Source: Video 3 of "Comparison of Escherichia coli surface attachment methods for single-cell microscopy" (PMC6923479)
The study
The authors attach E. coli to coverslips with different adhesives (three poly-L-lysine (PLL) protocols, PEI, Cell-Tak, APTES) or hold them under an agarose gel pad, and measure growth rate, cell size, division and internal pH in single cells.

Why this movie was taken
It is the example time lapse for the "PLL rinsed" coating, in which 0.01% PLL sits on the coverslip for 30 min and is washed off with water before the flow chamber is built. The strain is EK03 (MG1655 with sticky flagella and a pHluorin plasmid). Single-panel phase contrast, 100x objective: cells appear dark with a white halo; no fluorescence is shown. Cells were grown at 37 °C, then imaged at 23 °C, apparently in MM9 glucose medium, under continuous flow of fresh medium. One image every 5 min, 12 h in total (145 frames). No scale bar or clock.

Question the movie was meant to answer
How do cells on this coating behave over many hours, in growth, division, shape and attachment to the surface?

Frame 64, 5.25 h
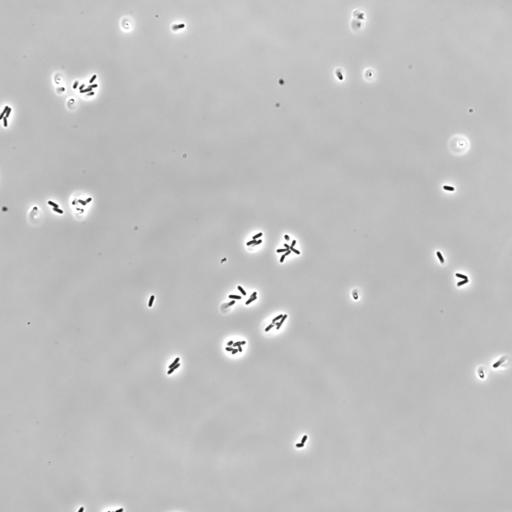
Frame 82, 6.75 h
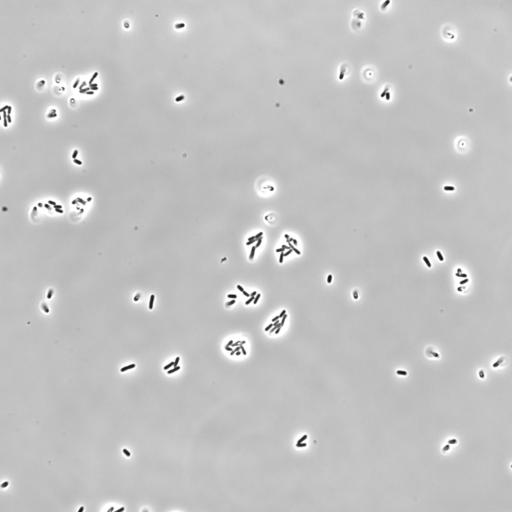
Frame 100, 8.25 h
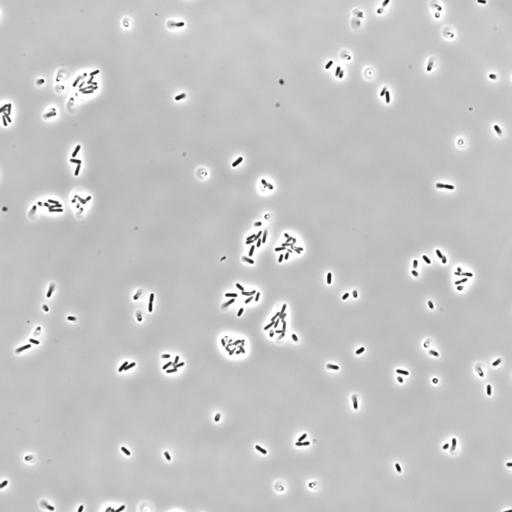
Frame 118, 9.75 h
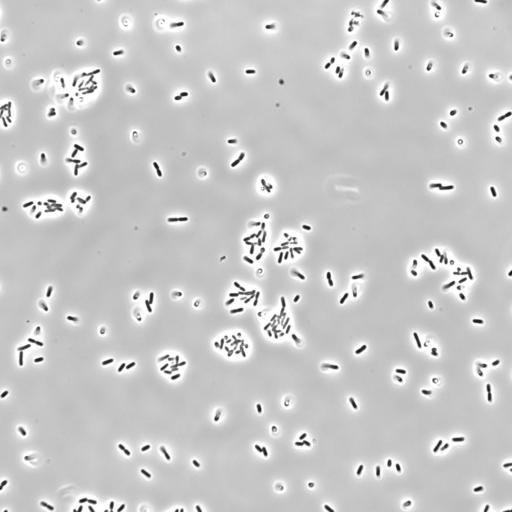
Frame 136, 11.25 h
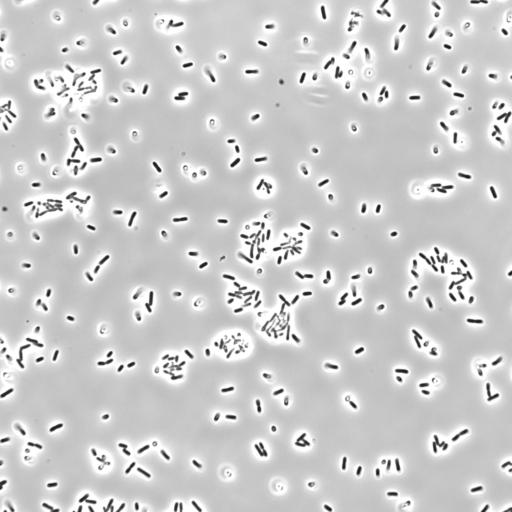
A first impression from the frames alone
Separated, nearly parallel rods line up like a picket row that extends one way. Seen: in the right-hand group one rod is replaced by two parallel, separated rods by 6.42 h, and further rods appear side by side by 7.50 and 8.25 h. In the lower right, two parallel rods at 8.83 to 9.25 h become three by 9.58 h and about five by 10.25 h, new ones mainly on the same (left) side. Rods lie across the row with gaps of roughly a cell length, unlike daughters that slide past each other in contact. Inference: similar orientation after a short hop is hard to get if a daughter tumbles free; a tether, perhaps a sticky flagellar filament, or a swing about one pole could keep orientation and limit distance. Independent landings aligned by shear are the alternative, although shear would probably favour orientation along the flow.

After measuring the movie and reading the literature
Bacterial "picket rows" mix landings and hopping daughters
Two eye-catching groups of side-by-side bacteria are real, but four of the seven cells added to them arrived without any member dividing, only one of the three daughters kept its direction, and separated neighbours in the movie are no more parallel than chance.

The tests needed for the proposed cause, labelled flagella, a FliC-less strain and faster imaging, cannot be run here. The tether is therefore untested directly; what follows concerns where the rods came from and whether they are aligned.

The first reader saw separated rods lining up and suggested that daughters make short hops while a tether holds their angle. Both groups are real. I traced seven additions. Four came with no halving of a group member and three with halving.

The two groups differ. In the right-hand group, two of three additions are daughters. At frames 77-78 a rod divides and one half sits 17 px to the left at nearly its old angle. At frame 97 another daughter lands about as far away but turned by ~48°. In the lower-right row, three of four additions (frames 106, 113, 119) appear while existing rods keep their length; only at frame 118 does a member divide, and its daughter moves ~7 px and turns ~25°. So one of three daughters kept its direction.

The movie shows no clear hidden order. Separated neighbours are as parallel as shuffled ones at frames 111, 124 and 143 (p=0.61, 0.42, 0.07). Landers near a rod differ from it by 48°, against 45° for all pairs. The power check was favourable but used more pairs than the test. In other movies 1 of 11 frame tests is nominally significant; the gel pad was not testable.

Some measurements cut the other way. Frame 143 is near threshold, landings sit slightly closer to cells than random placements (17% v 10% within 5 px), and a lander at frame 90 is roughly parallel to its neighbour. Hops of 10-30 px in this movie alone do not exceed the null (9 v 4.7, maximum 10).

Short hops do exceed the null on PLL in-chamber, MOESM3 and Cell-Tak, not PEI. They go mostly left in those three and here (15 of 19). I infer that left is downstream. The source Methods say daughters often detach in flow, and Hubert et al. saw E. coli re-attach 5-10 µm away at low shear and at downstream colony tails at higher shear. Nothing here is new beyond counts on these coatings.

The best reading is landings plus flow-carried daughters, grouped by eye (about 85%). A tether for the single frame 78 event is not excluded.

By file order the main movie is probably SI-Video 4, PLL air-dried, not PLL rinsed.

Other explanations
1. Flagellar tether keeping distance and angle, about 6%. For: sticky-flagella strain; 1 of 3 daughters (frame 78) kept its angle. Against: the other 2 of 3 turned; of 19 hops of 6-30 px, 5 kept angle within 20° (26%) against 36% in the time-shifted null. Not excluded for a single event.
2. Swing about one pole, about 4% as the cause of rows. Could fit the ~7 px move at frame 118. Against: at frame 78 the rods are fully separated with the same angle.
3. Shear-aligned landings, about 5%. Against: lander angles here are broad (30° bins 31, 24, 19, 21, 19, 19). For: MOESM3 landers favour the horizontal (27, 6, 5, 5, 6, 29), so alignment can occur in this setup, but along the axis that would not make this row of near-vertical rods.
4. Artefact of drift or splicing: excluded for these frames; arrivals stay put after registration.

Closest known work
PMC11263347 (Hubert et al. 2024; passages opened), the nearest: E. coli under flow. At the lowest shear (7 per s) most detached cells re-attached at once, 5-10 µm away; at medium shear they re-attached at the downstream tail of colonies; late re-attachment from upstream also occurred. Same: short hops, re-landing, bias along flow. Differs: other strain, no sticky flagella, no coating comparison. Shear here is about 3 per s by my estimate.
PMC5856753 (Asymmetric adhesion, Nat Commun 2018; passages opened): polar adhesion drives repositioning of daughters in contact. Differs: not separated cells.
PMC2818839 (not opened, search abstract only): daughters slide side by side on agar.
PMC6923479 (source, opened): daughters often detach in flow.
Left as new: nothing established; only hop counts on these particular coatings.

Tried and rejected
- Parent search by local loss of dark area and by rod length: parents for 3 of 7 row additions (78, 97, 118). Donors beyond 60 px or losing under 9 px of dark area could be missed.
- Hops of 10-30 px in the main movie: 9 v null 4.7 (max 10), not significant; 6-30 px, 19 v about 5.
- Angle kept within 20° in hops, observed v null: main 0.26 v 0.36, PLL in-chamber 0.21 v 0.18 (slightly above), MOESM3 0.27 v 0.27, PEI 0.15 v 0.28, Cell-Tak 0.19 v 0.20. No clear excess.
- Picket-chain search misses the five-rod row as one chain at frame 124 (longest 3), so it is weak; the hand trace and neighbour-angle test carry the conclusion.
- Corrected from my first version: it said 16 frame tests (there were 14 in all, 3 here and 11 elsewhere), said kept angle was above the null in no movie, and called both rows mostly landings (true of the lower-right row only).

